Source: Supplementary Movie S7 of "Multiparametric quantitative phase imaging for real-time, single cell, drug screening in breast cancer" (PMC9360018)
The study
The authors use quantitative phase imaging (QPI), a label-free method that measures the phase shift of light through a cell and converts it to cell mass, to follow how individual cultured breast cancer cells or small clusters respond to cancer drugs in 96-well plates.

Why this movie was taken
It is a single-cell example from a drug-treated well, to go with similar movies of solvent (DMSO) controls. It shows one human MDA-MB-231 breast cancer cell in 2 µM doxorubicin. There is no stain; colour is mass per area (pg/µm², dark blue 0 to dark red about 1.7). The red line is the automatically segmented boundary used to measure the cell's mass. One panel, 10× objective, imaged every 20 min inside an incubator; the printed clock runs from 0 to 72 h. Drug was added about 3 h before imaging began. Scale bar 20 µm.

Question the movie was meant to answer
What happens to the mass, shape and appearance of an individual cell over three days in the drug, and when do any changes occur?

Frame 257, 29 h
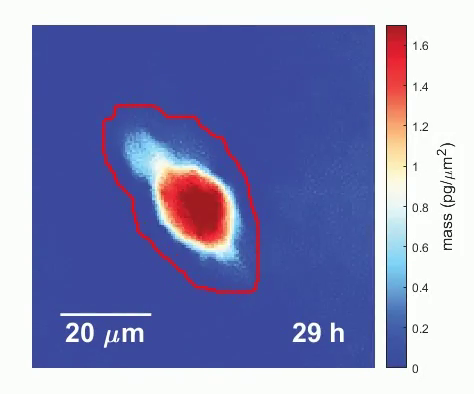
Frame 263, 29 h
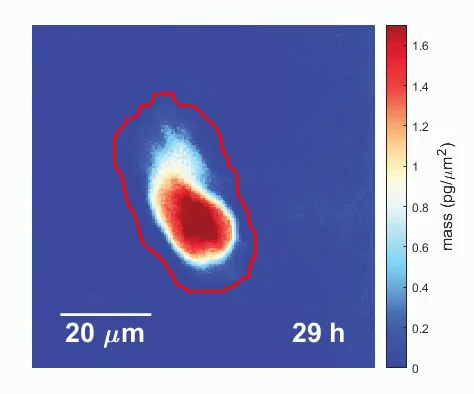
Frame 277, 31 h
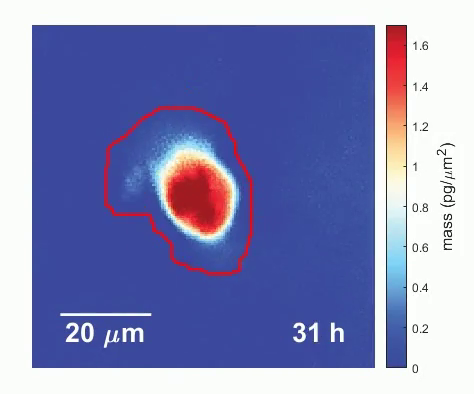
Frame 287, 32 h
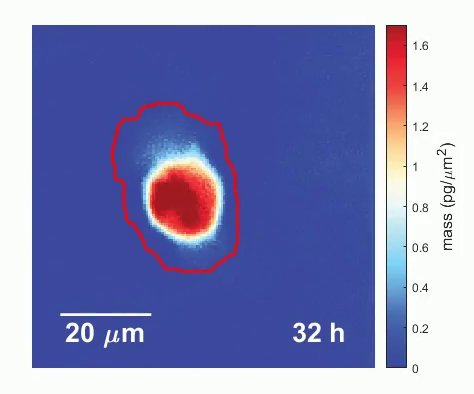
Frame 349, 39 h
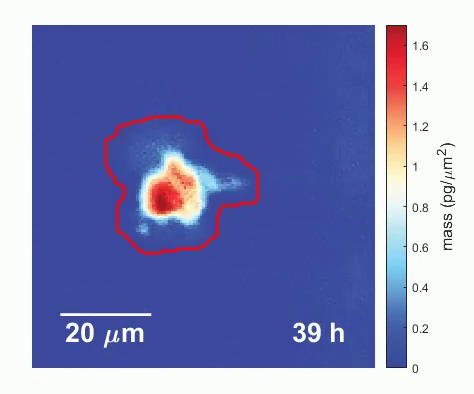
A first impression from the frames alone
About half the dry mass is lost while the body shrinks, hours before structural collapse. Frames: the compact, saturated body at 35-37 h becomes a smaller, angular body at 39 h, mostly about 0.9-1.3 pg/µm² with one dense region. Footprint and thickness fall together, the reverse of every earlier shape change. By the notes' estimates, mass drops from at least 420 to about 220 pg, and the visible fragments hold little of it. Known: apoptotic cells usually shrink by losing water and keep most dry mass until they fragment or their membrane fails. Inference: either the membrane leaked protein during blebbing, about 7 h before the visible collapse, or large pieces floated out of focus between samples. One reading means early lysis and the other means dispersal of apoptotic bodies.

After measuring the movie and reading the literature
Dying cell loses half its mass, already reported
One breast cancer cell in doxorubicin really does lose about half its measured mass in roughly two and a half hours before its remains spread out, but the source paper already plots this loss as the cell's death, and a similar loss was measured earlier in cells killed by T cells.

Neither the route of the loss nor the type of death can be tested here: there is no caspase or membrane signal, no raw phase, and one sample every 20 min. What can be tested is the loss itself, in one cell.

That loss is real. Converting colour back to mass, I find a median of 423 pg at 33-36.3 h and 224 pg at 38.6-42 h, a 47% fall. The largest comparable fall elsewhere in the movie is 19%. Rounding at 27-29 h did not reduce mass, so rounding does not imitate it. Clipping makes the starting value too low, not too high. Edges stay steep during the first fall, and the whole-field signal falls too, so focus and segmentation are poor explanations.

The order of events is suggestive only. About 100 pg is gone before the first streak appears at 37.8 h; a 16 pg object is seen at 38.0-38.2 h and is gone at the next sample. That leaves room for leakage. But the footprint shrinks first, as shedding would give, and pieces can leave between samples. Step noise is 25 pg, one step in the drop rises by 42 pg, and nearly half the core is clipped at that time. The first reader's either/or is fair, and neither side is established.

The collapse at 45-47 h is a separate and smaller step. The dense core falls from 161 to 86 pg, while mass inside the outline goes from 207 to 185 pg across it, so it is mostly spreading, with some loss.

The main finding is not new. The text describes an abrupt decrease in mass during cell death at -0.217 per h and cites this movie. Fig. 1j and Fig. S5 plot it, and Fig. 4c plots another dying cell, in docetaxel, that loses mass more slowly. The paper does not, in the passages read, ask where the mass went or describe the spreading.

The biology is also familiar. T-cell targets ball up, lose 20-60% of their mass over 1-4 h and then condense (PMC3720853). In doxorubicin-treated prostate cells, steep mass loss is linked to membrane rupture or fragmentation (PMC6994697). The premise that dying cells keep most of their dry mass until late is therefore too strong.

None of three other single-object movies measured shows the event, but none shows this cell line dying in doxorubicin. I score it low: real, already in the paper, with an open but ordinary question of route.

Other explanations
1. Display clipping hides mass in a condensed core. For: nearly half the >0.6 core is clipped at 36-37 h, so the earliest part of my drop may be affected. Against: clipped area then shrinks with the mass, only 9% of the core is clipped at 38.7 h when the mass is lowest, and the paper's plotted curve has the same drop. Under 3% as the main cause.
2. Phase-unwrapping error inflates the 30-36 h values. Against: reconstruction is from differential phase contrast, not an interferometric wrapped phase (general knowledge); mass is continuous across rounding. About 2%. Raw phase was not available to test it directly.
3. Defocus or part of the cell lifting out of range. For: one autofocus per imaging cycle and a rounded cell. Against: edges stay steep during the first fall, and mass never recovers. Edge gradients do fall later (0.34 to about 0.26 by 38.7 h), which goes with a lower cell but does not exclude mild defocus. About 8%.
4. Segmentation dropping part of the cell. Against: total field signal falls likewise, 419 to 246 pg. About 2%.
5. Division with a daughter leaving, which gives the same size of fall in S4. Against: no second dense round body; angular remnant with fragments. About 1%.

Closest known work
PMC9360018 (source, opened): same cell, same drop, plotted and named cell death; it does not discuss the route or the later collapse.
PMC3720853 (passages opened), nearest outside paper: targets killed by T cells ball up, lose mass very rapidly over 1-2 h, 20-60% over 1-4 h, and the central body condenses over the next 2-5 h. Same size and time scale; different killer and cell type.
PMC6994697 (opened): doxorubicin-treated prostate cells with caspase and propidium iodide; steep mass decrease attributed to membrane rupture or fragmentation and, after blebbing, to secondary necrosis. Same drug; it has the death reporters missing here.
PMC9047449 (opened in part): sigmoidal phase changes in apoptosis and necrosis; does not address the route of loss in the passages read.
Left as new: only the description, in 1 cell, of a second spreading step about 7-9 h after the drop.

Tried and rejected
Clipping, defocus, segmentation loss, held frames and division were tested in the pixels and rejected as the main cause. Missing mass was sought as neighbouring fragments and only a small part was found. The glow at the right edge is present before the drop, so it was not counted. My earlier statements that the second step brought no clear mass loss and that 125 pg went before fragments were checked and narrowed to about a tenth and about 100 pg. No other movie showed the event. Other searches gave no closer case.

